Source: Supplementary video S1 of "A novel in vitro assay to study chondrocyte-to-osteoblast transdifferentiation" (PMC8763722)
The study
The authors grow the mouse chondrogenic cell line ATDC5 in chondrogenic medium (insulin, ascorbate 2-phosphate, 6% oxygen) for 7 days, then change to osteogenic medium (β-glycerol phosphate, ascorbate 2-phosphate, BMP-2) for up to 3 days, and test how the cells respond.

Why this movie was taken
It is one of a pair of live recordings from day 7 to day 8, one of control cells kept in chondrogenic medium and one of cells just moved to osteogenic medium. The file does not say which is which; the order in the text suggests S1 is the control, but this is unsure. Single greyscale panel of transmitted-light images of a flat culture; no fluorescent marker is mentioned. Imaged on a Leica DMI6000B at 37 °C with 5% CO2, one image every 15 min for 24 h (97 frames). No clock is visible in the frames shown. A large white scale in µm is overlaid, but its right-hand label is cut off ("75..."), so the exact scale is uncertain.

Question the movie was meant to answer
What do the cells look like over this day, and does their shape depend on the medium?

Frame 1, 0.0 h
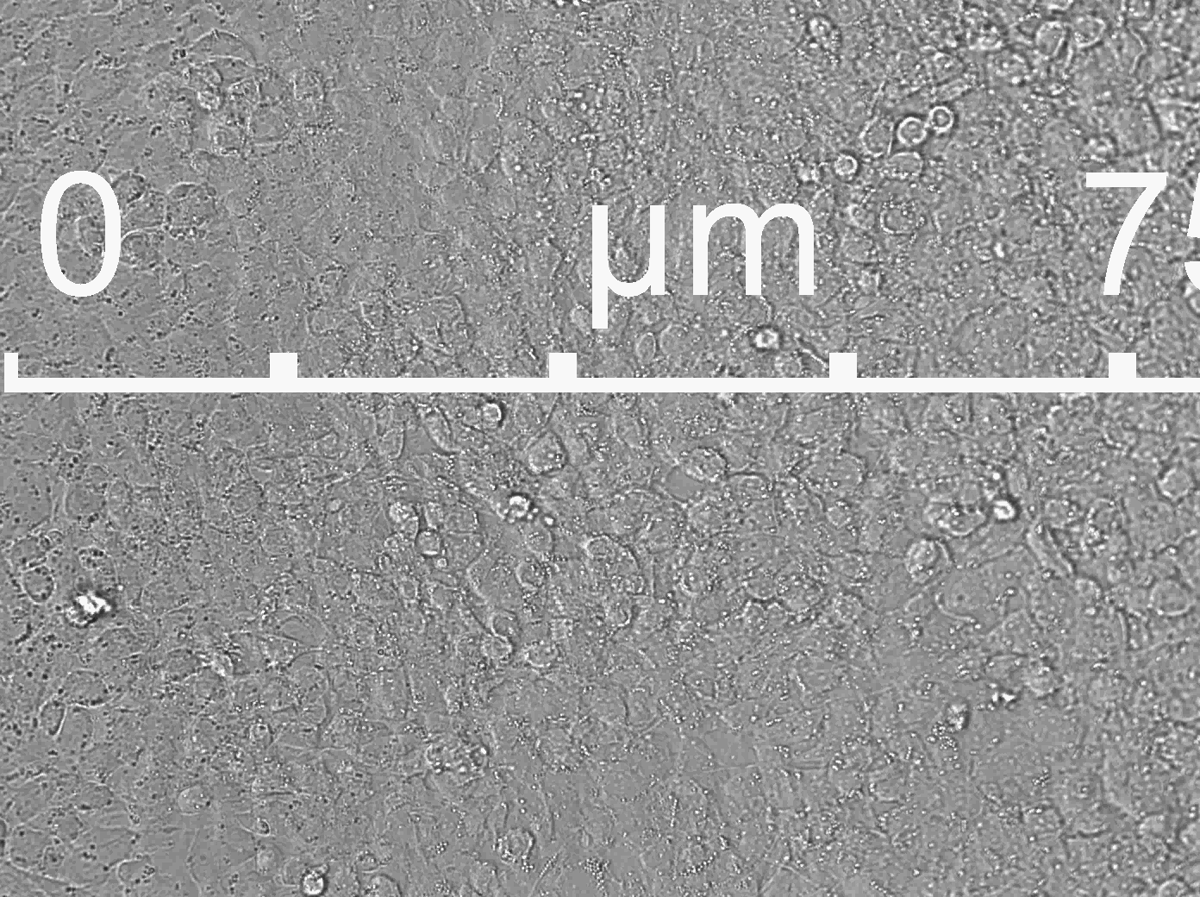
ATDC5 cells are mouse chondroprogenitors. Insulin, acting largely through the IGF-1 receptor, pushes them toward chondrocytes, while ascorbate supports collagen hydroxylation and low oxygen is known to favour the cartilage programme through HIF and Sox9. After a week, such cultures normally pack together and secrete collagen II and aggrecan. In growth plates, some hypertrophic chondrocytes survive and become osteoblasts; the assay tries to reproduce that switch with BMP-2, which signals through Smads to Runx2, and a phosphate donor for mineralisation. This recording asks whether cell shape changes within the first day, though which medium these cells received is uncertain.

At the start the cells form a confluent, probably partly multilayered sheet, so most borders are hard to trace. Broad, flattened polygonal or rounded outlines lie among a few thin, spindle-like processes, suggesting a mixed population rather than uniform chondrocytes. Abundant small granules fill the layer, probably vesicles or lipid droplets; their shift from dark to bright across the field most likely reflects focus, not cell type. A few cells are round and refractile, including one touching pair, which could be dividing, dying or loosely attached; later frames should help. Matrix and gene expression cannot be read without labels.

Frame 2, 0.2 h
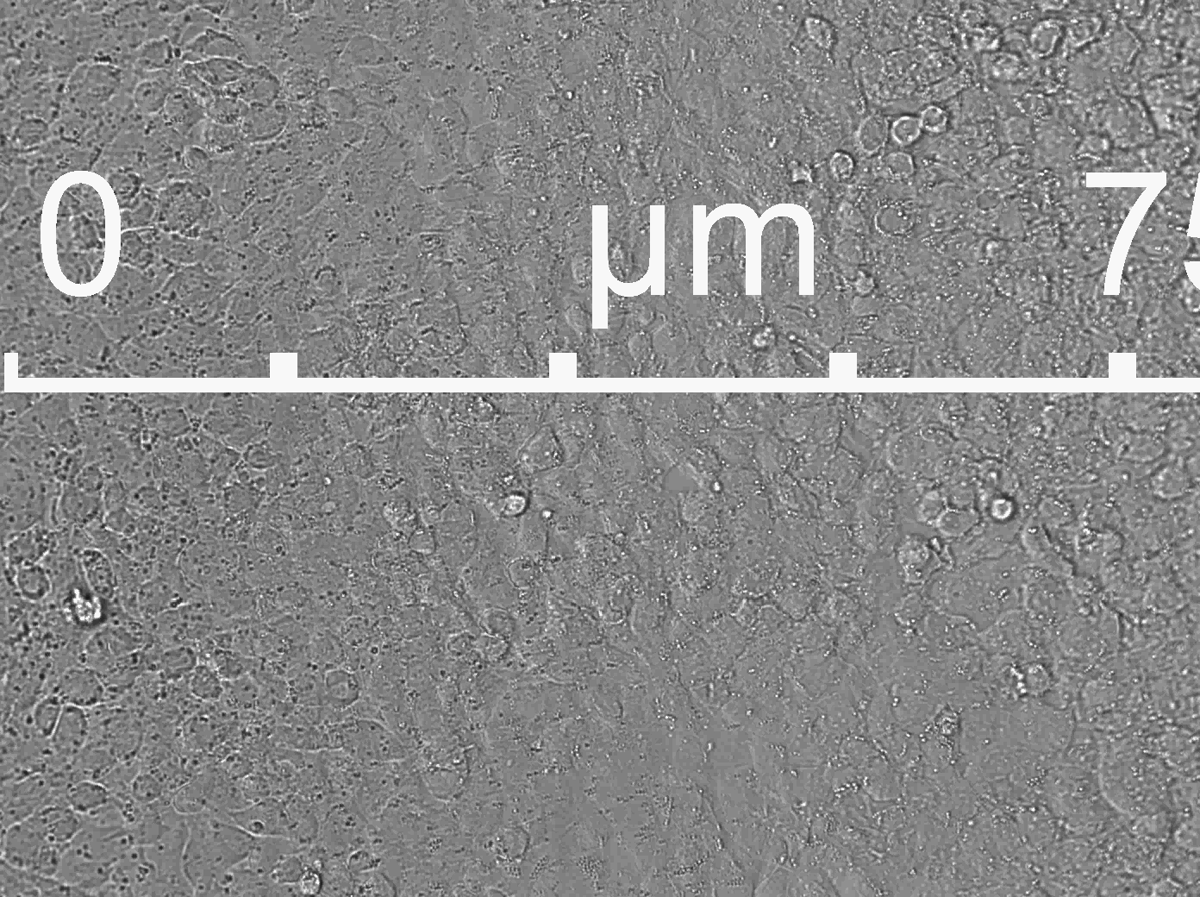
The sheet stays essentially in place over these 15 minutes: its cells keep their neighbours, and a small gap in the middle of the layer, probably bare substrate, neither closes nor widens. That is expected of crowded cells held by contacts and matrix. If these cells did receive BMP-2, Smad phosphorylation can begin within this time in other cells, but Runx2-driven changes in gene expression and shape normally take hours to days, so an unchanged layout does not identify the medium.

Granules in the central cells now look darker and the cell outlines fainter, which supports the earlier reading that focus, rather than vesicle content, sets their contrast. The touching round pair is still together and has not spread, though it looks less refractile. Freshly divided daughters often take tens of minutes to flatten, so division remains possible, as does loose attachment. No cell has clearly divided or died.

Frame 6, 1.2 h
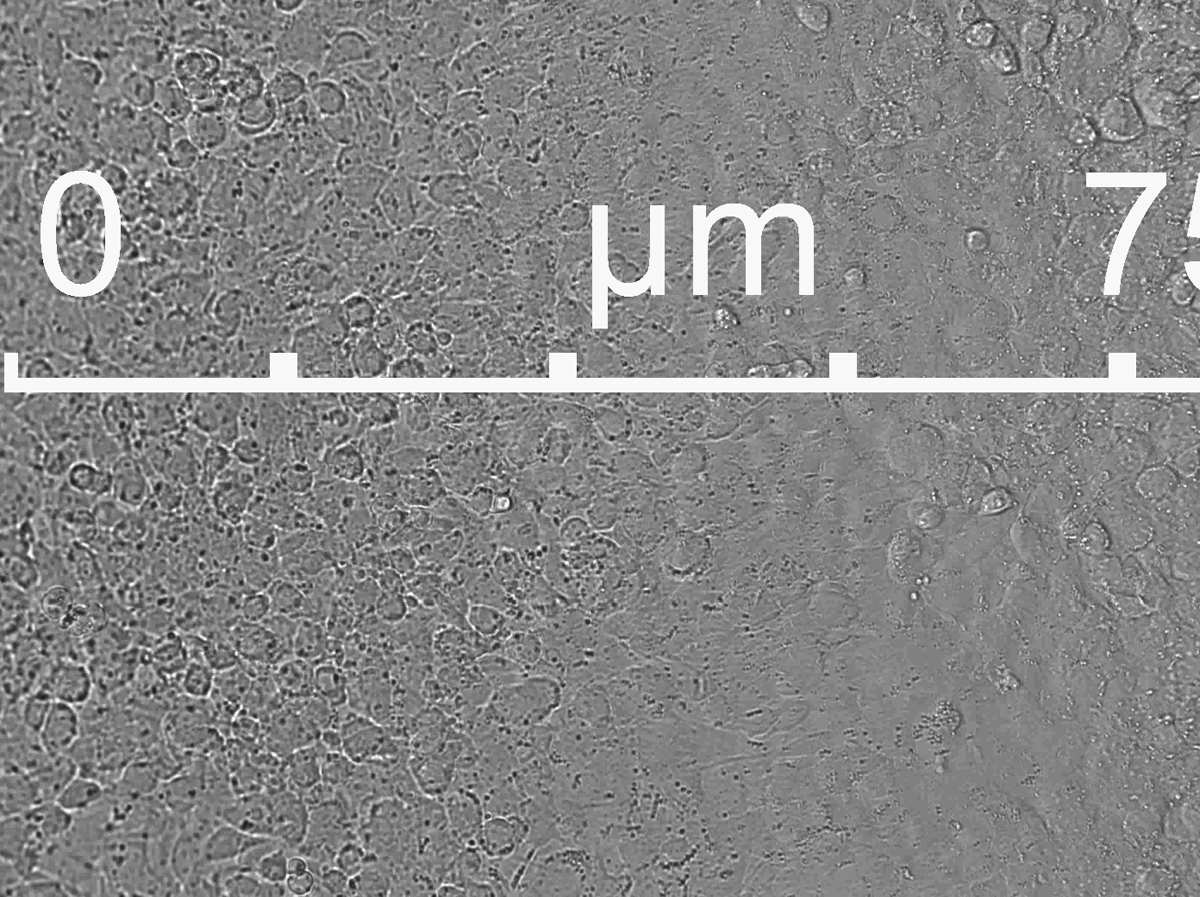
The crowded sheet holds together while a few rounded cells on or in it change. One refractile cell on the side farthest from the scale's zero is round at 0.2 h, oval by 0.5 h and angular by 0.8 h, then tapered by 1.0 h, probably re-forming adhesions and spreading by actin-driven protrusion. The touching pair seen earlier changes one cell at a time: one partner loses its rim by 0.8 h while the other is still round, and by 1.0 h only granular outlines remain. Staggered flattening after division would fit, but no mitosis was seen, and detachment or defocus is also possible.

In contrast, a small bright cell near the middle shrinks to a compact body. That could be early apoptotic condensation, or a cell that has only pulled in its edges. The grainy clump on the opposite side looks like a rounded cell by 0.8 h and resolves into two touching round bodies by 1.0-1.2 h, probably two loosely held cells.

The many darker, rounder outlines emerging on that side follow a focus change advancing across the field, so they are not evidence of collective rounding or of osteogenic medium. The central gap can no longer be identified, but closure is uncertain for the same reason.

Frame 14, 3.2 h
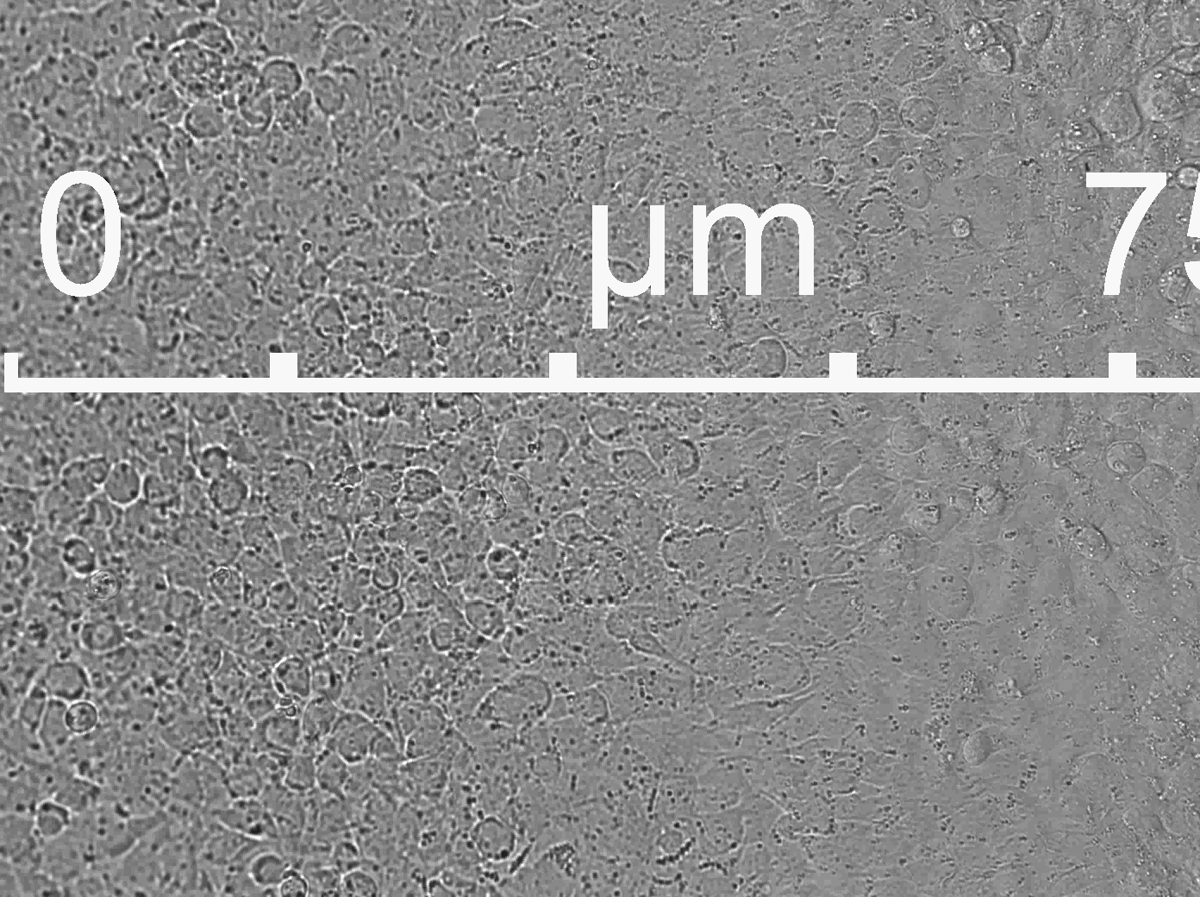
The cell layer keeps its crowded arrangement while loosely held cells change shape, and one that looked condensed recovers. The small bright cell near the middle stays compact to 1.5 h, then enlarges into a smooth rounded cell by 2.0 h and lies broadly against a neighbour by 2.2-2.8 h. That argues against the apoptotic condensation I suggested and fits a living cell that pulled in and respread.

Near the scale's zero, the two touching bodies become smooth, clear spheres by 1.8-2.5 h. One is no longer distinct from 3.0 h, through defocus, overlap or detachment, while the other turns grainy but keeps about the same diameter at 3.2 h. Loose cells rolling over the layer would look like this; blebbing or early death is possible, but I see no collapse.

The angular refractile cell on the far side does not flatten as I suggested. It is rounder by 2.0-2.5 h and compact and grainy by 3.2 h, so it may be failing or simply not attaching.

Elsewhere, apart from a small early shift of the whole field, the rounded cells keep their places, consistent with restraint by contacts and matrix. More outlines become visible as the focus change advances, so neither medium is indicated, and I see no clear division.

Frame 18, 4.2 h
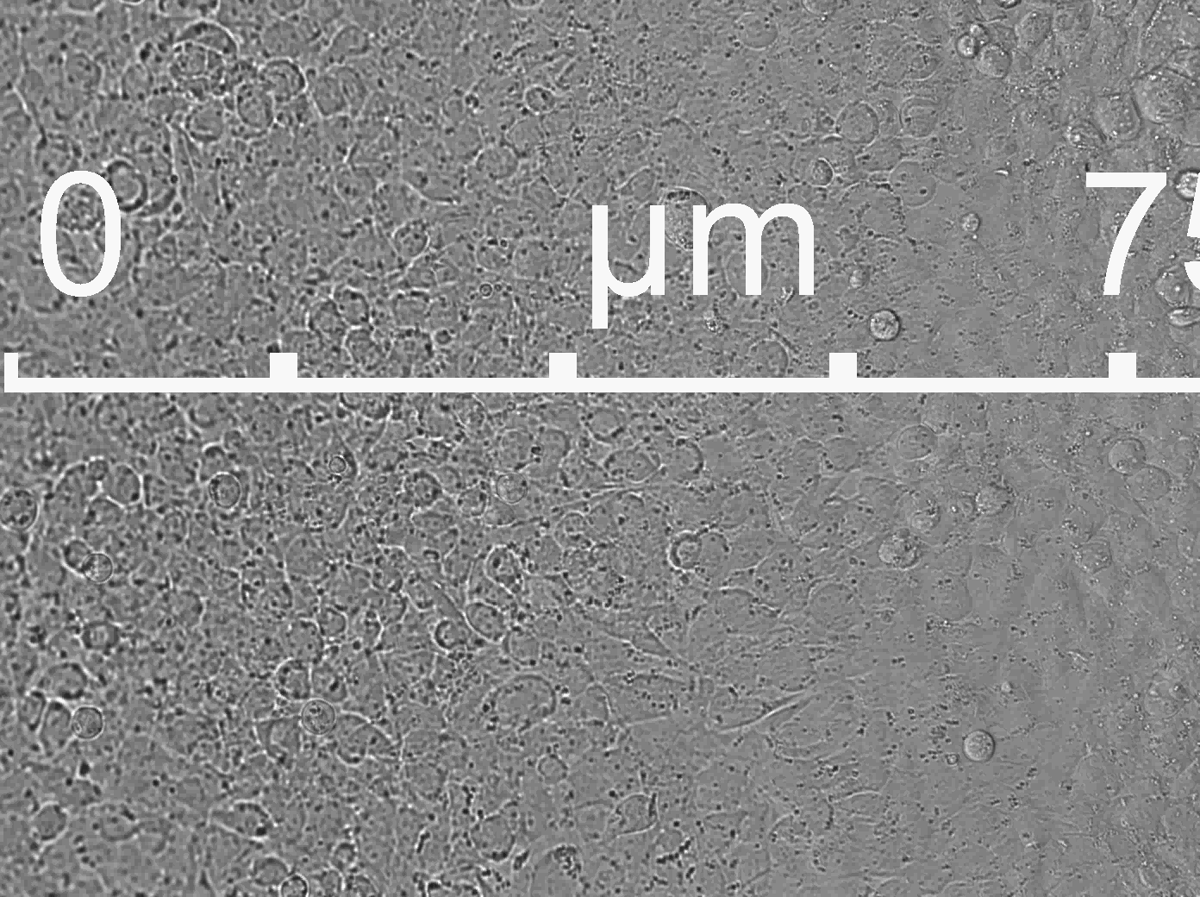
A few cells within or on the sheet round up while their neighbours keep their places. On the far side, two cells become smooth spheres: one below the bar has a clear rim from about 3.8 h, with a separate small refractile fragment beside it, and one above the bar is spherical by 4.0 h. Rounding like this needs weaker adhesion and higher cortical actomyosin tension, and it could precede mitosis, detachment or death.

Near the scale's zero, the grainy round body moves up against a darker rounded cell, shows only as a crescent at 3.5 h and is a smooth sphere from 3.8 h. Because it was already round and travels over the layer, it looks loosely attached. It contains a faint band, possibly a metaphase plate, but vesicles could look the same and no cell has split. Focus may also sharpen some rims. Another cell close by has a sharp oval rim by 4.0 h.

A few spindle-shaped cells persist among the rounder ones, so the mixed population has not changed overall and neither medium is favoured.

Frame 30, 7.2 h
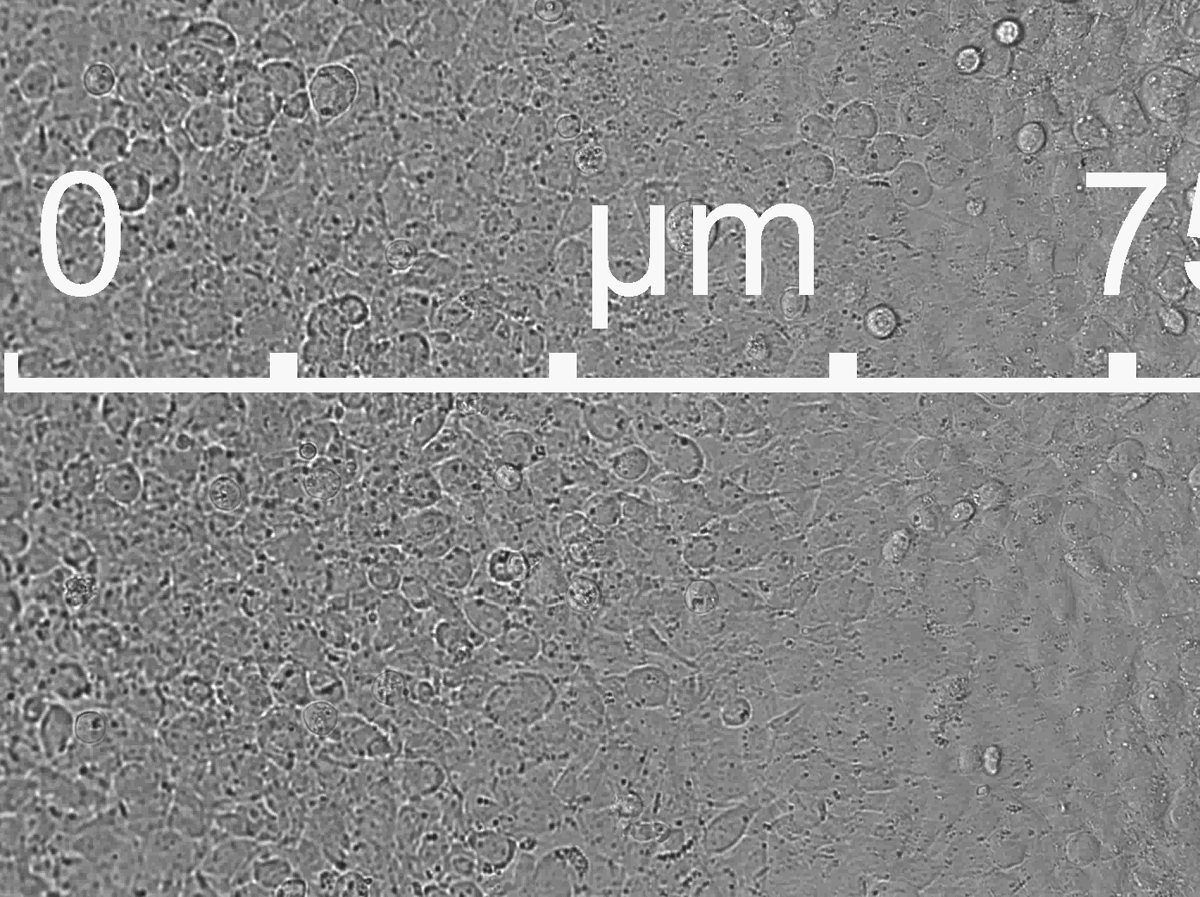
Two rounded cells now probably divide while the crowded sheet stays in place. On the far side, the smooth sphere keeps its rim to 6.8 h, breaks into bright lobes at 7.0 h and is two bodies side by side at 7.2 h, one already paler and flatter. Below the bar in mid-sheet, an angular cell draws itself in, is a sphere from about 5.8 to 7.0 h and is also two bodies at 7.2 h. Rounding followed by a split in two fits mitosis; during cytokinesis, polar blebs are thought to relieve the pressure made by the constricting actomyosin ring [PMC6933522]. The far sphere stayed round for about three hours, long for a mitosis, and no chromosomes are visible, so apoptotic fragmentation remains possible.

The sphere with the faint band, near the zero, slips past its darker neighbour, is smooth again on the other side at 5.0 h and is gone by 5.5 h. That weakens the metaphase reading and fits a loose cell. The grainy clump there at 6.8 h appears after more than an hour with nothing visible, so it may be another cell. The one with the sharp oval rim stays round.

Mid-sheet, a tapered cell pulls in its ends and is round from about 5.0 h, undivided at 7.2 h. None of this identifies the medium.

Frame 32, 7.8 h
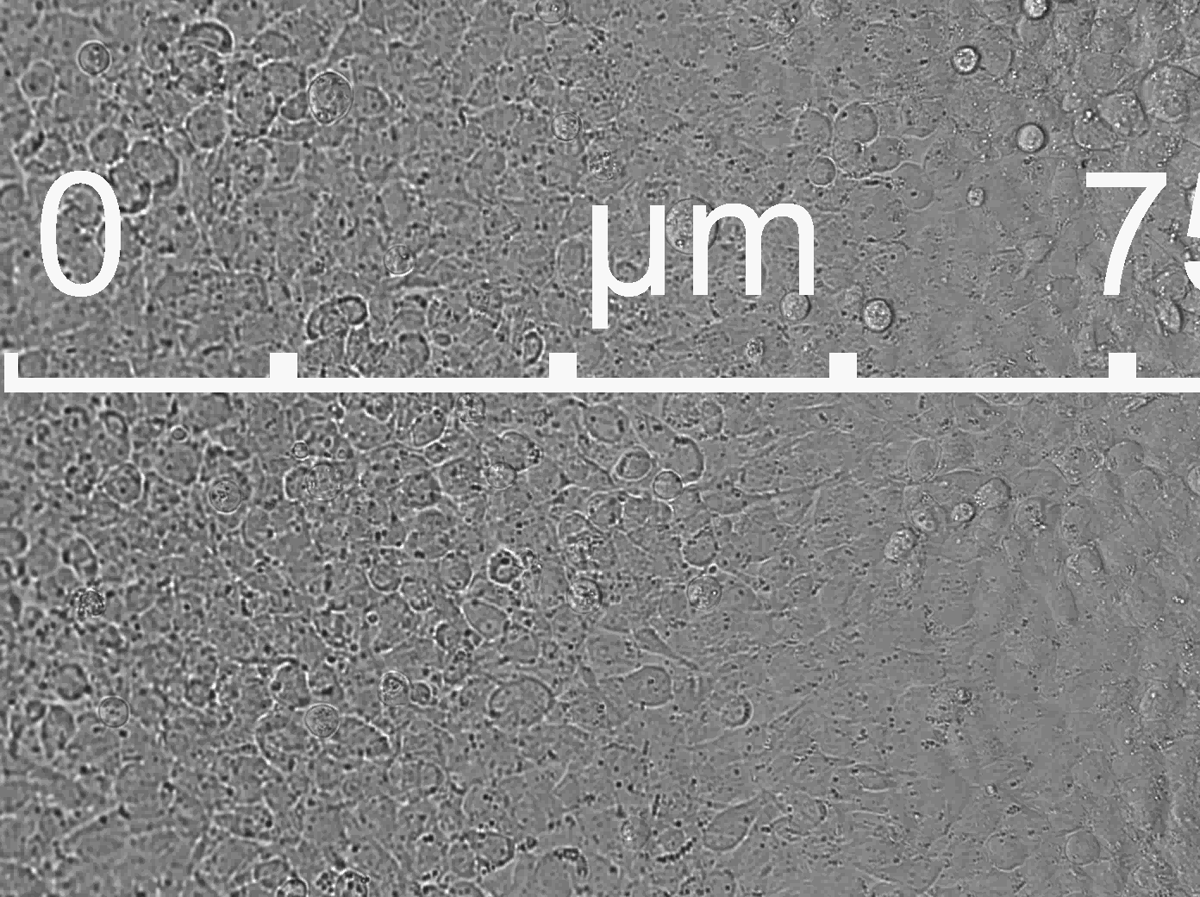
The two pairs formed by the probable divisions now flatten back into the sheet. On the far side, the brighter body has lost its refractile rim by 7.5 h, leaving two pale, low discs side by side, and by 7.8 h no rims remain. Below the bar in mid-sheet, the two bodies touch at 7.5 h and are reduced to a faint outline by 7.8 h. Daughters that rebuild adhesions after cytokinesis would respread like this, which makes division likelier than the death of either parent, though the long rounding of the far cell is still unusual. The small fragment near it was there before the split and stays, so it was probably not shed by it.

Near the far upper edge, one bright round cell moves about its own diameter away from its rounded neighbour between 7.2 and 7.8 h. This suggests weak adhesion, since the sheet around them barely moves. The dark, grainy clump near the scale's zero persists, as a dead or loosely held cell caught on the layer would.

Mid-sheet, a small smooth sphere lies beside an oval cell by 7.8 h, probably a bleb or a newly rounded neighbour. No collective change in shape indicates the medium.

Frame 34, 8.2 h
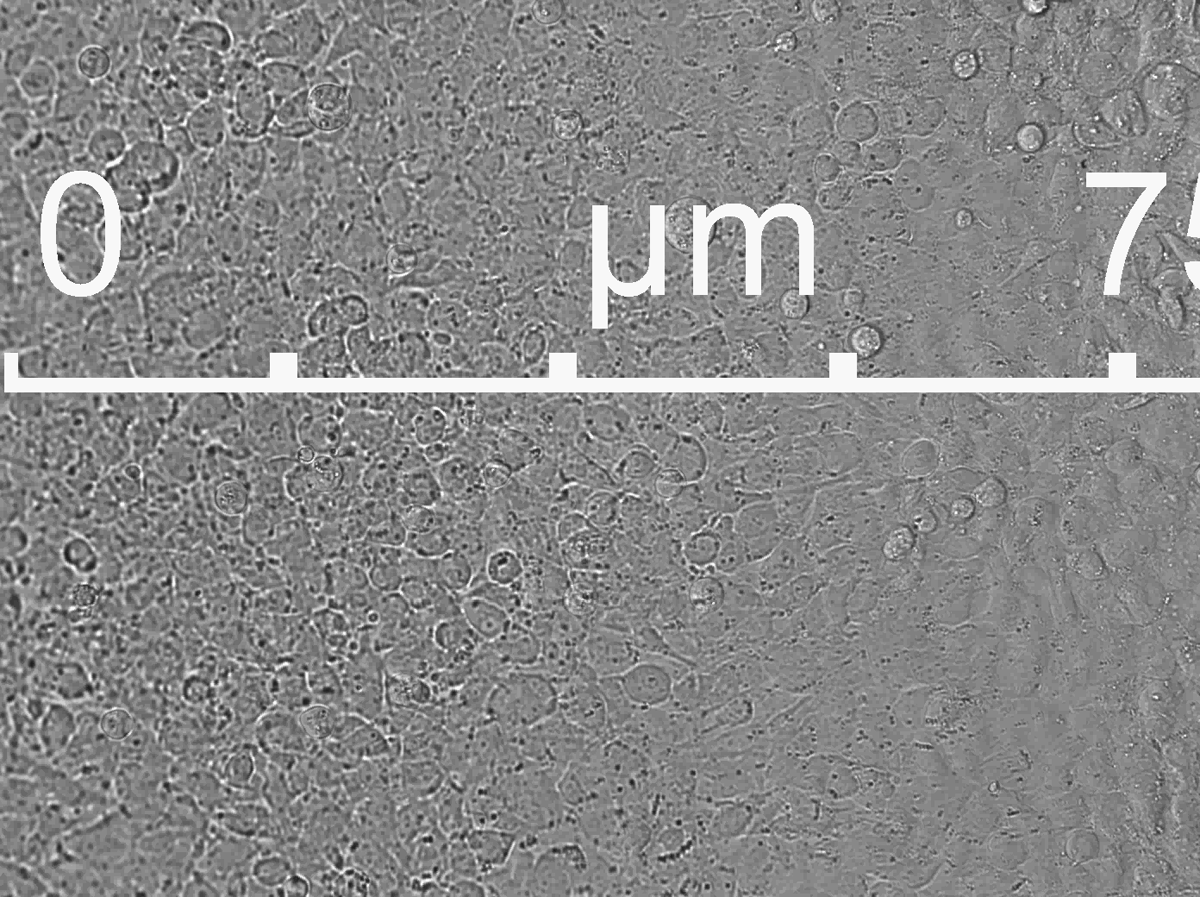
Loosely held rounded cells shift over a sheet that otherwise stays put. On the far side, a refractile sphere just above the scale bar moves by nearly its own diameter, and a smaller compact one farther out moves in a similar direction, while nearby round cells hardly move. Both keep their round form and show no leading protrusion, so fluid flow or tugging by the cells beneath explains this better than active crawling.

Below the bar, four rounded cells keep their row, probably held by mutual contacts or shared matrix. None splits or spreads, so they look like persistently poorly attached cells rather than a burst of mitosis.

Mid-sheet, the small sphere beside the oval cell persists, though fainter. Ordinary blebs usually retract within minutes, so a separate rounded cell or a stable apoptotic bleb is now more likely. The dark clump near the scale's zero remains, with no visible clearance. Shape in the sheet as a whole still does not identify the medium.

